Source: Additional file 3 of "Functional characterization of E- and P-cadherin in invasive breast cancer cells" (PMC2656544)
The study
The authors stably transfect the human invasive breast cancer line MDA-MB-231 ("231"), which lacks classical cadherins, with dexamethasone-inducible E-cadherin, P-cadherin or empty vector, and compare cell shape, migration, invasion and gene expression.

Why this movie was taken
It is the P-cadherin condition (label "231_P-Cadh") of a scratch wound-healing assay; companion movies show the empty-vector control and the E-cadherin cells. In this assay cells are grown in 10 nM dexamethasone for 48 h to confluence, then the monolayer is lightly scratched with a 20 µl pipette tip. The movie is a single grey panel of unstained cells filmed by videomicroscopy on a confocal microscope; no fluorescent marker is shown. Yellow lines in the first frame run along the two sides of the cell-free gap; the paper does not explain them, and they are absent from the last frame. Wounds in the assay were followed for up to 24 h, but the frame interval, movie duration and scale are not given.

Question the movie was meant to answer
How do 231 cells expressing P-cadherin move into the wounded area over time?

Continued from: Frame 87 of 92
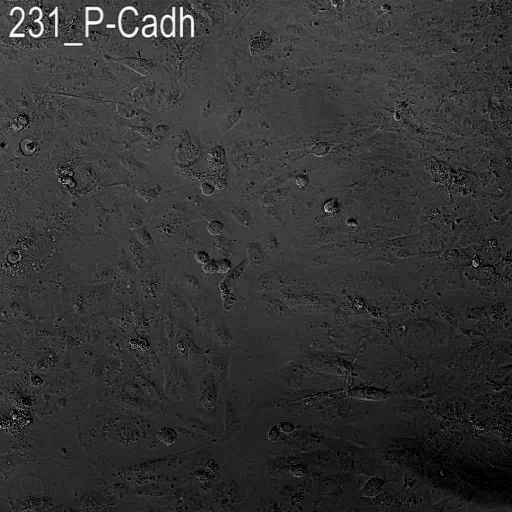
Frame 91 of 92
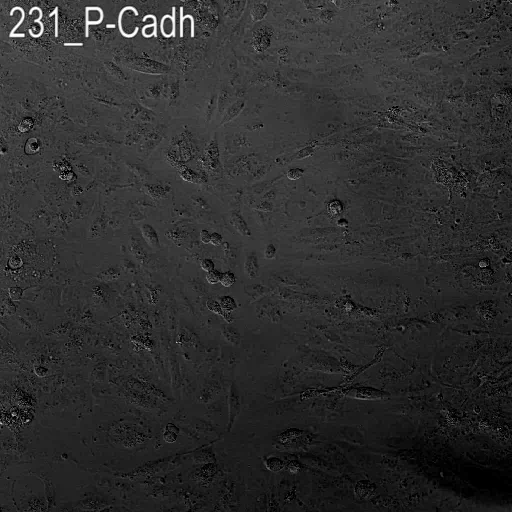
The isolated cell's bridge across the middle gap was short-lived. It withdraws the tip that met the tongue's front, spreads as a triangular fan beside the touching spheres, then contracts into a compact mass. Probably its adhesion there was too weak to withstand actomyosin contraction, so this contact gives no sign of a stable P-cadherin junction.

Mitosis continues alongside. In the sheet opposite the tongue, the sphere above the touching cells stays round for several frames and then becomes two equal bodies in one step, confirming division. A lower body in the same sheet ends two-lobed, but it has been round for many frames, so blebbing is as likely as cleavage. The smooth pair higher on this margin and the pair low on the tongue's front flatten into elongated outlines, as daughters rebuilding adhesions would, while the touching trio stays round.

I should withdraw early mitosis for the spindle with long processes: it flattens again without visible daughters, so contraction is likelier.

A spindle now lies along the lower margin opposite the tongue, but the lower gap remains open, at roughly a fifth of its starting width, and overall closure in this interval is slight.

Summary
Two sheets of 231 cells close the wound by combining migration with proliferation. Thin lamellae enter the gap first (frames 1–12), then cell bodies follow, probably as actin-driven protrusion, integrin adhesion and actomyosin traction alternate. The gap falls to about 40–60% of its starting width by frame 51, about 20–35% by frame 71, and by frame 91 the sheets meet or nearly meet above and at mid-gap while roughly a fifth remains open below. Both margins contribute similar ground: the side opposite the tongue moves slightly more at first, and the tongue's side more in the upper part later.

The movie carries no clock. Every sixth frame repeats the one before it, and the companion movies show 10–10.6 minutes between distinct frames; if the same holds here, the movie spans about 13 hours.

Division is first clear at frame 22. By eye there are about six divisions by frame 45 and roughly three times as many afterwards, with rapid cleavage and variable readhesion. Not every rounded cell is mitotic: some bleb, show lobes that merge again, or stay round for dozens of frames while the sheet carries them. Division can add cells, but the steady drift of cells behind the edges shows that migration drives much of the advance. An isolated cell repeatedly rounds, respreads and turns without lasting attachment. As the fronts arrive, settled particles that had lain still are pulled back into the sheets (frames 23–44).

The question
The cells enter the wound mainly as two continuous but irregular fronts, with lamellae ahead and bodies following; few clearly leave singly. Frames 6–12 show early protrusion, frames 27, 51 and 71 progressive narrowing, and frame 91 near-closure. Edge cells remain individually shaped, often spindle-like, so this is neither a smooth epithelial sheet nor free dispersal.

The companion movies frame this. The control cells enter mostly as separate spindles, as their caption says, while the E-cadherin cells move as clusters. Here the texture behind the edges drifts gapward together, with drift about as large as the local scatter; in the control movie drift is about an eighth to three-fifths of the scatter, and in the E-cadherin movie about half or more. That places these cells nearer collective movement than the control, but one movie each, with different contrast and possibly different scale and density, cannot prove that P-cadherin causes it or compare speeds. That needs replicates, junction staining, and the same cells without hormone.

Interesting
1. Cells may be engulfing neighbours. In the sheet opposite the tongue, round bodies sit inside ring-like outlines (frames 51, 71 and 91). Breast lines lacking E- and P-cadherin, MDA-MB-231 among them, form few cell-in-cell structures, and restoring either cadherin can induce them in tumour cells that lack both (PMC4648412), but vacuoles or overlying dead cells could look similar. Confidence: low. Test: mix two differently labelled populations, image in three dimensions, and compare vector controls and ROCK inhibition.

2. The fronts clear the gap of settled bodies. At least three, still for many frames, move tens of pixels rearward into the sheets once an edge reaches them. Rearward flow over the lamella or uptake by the edge cells could do this. Confidence: high for the movement, low for the mechanism. Test: scatter labelled beads and dead cells in the gap and see whether they end on or inside the cells.

3. Mitotic rounding appears more frequent late and near the margins (frames 60–91). Freed space or stretching may promote division, or the cells may simply be cycling. Confidence: high for several divisions, low for enrichment. Test: map divisions by distance from the edge using a cell-cycle reporter, and block proliferation during closure.

4. The isolated cell turns repeatedly while the sheets advance steadily, and it ends near where it began in spite of a long path. Neighbours may supply direction through contacts or crowding. Confidence: high for its turning, low for the cause, since this is one cell. Test: track many isolated and edge cells with and without P-cadherin induction or blocking antibody.

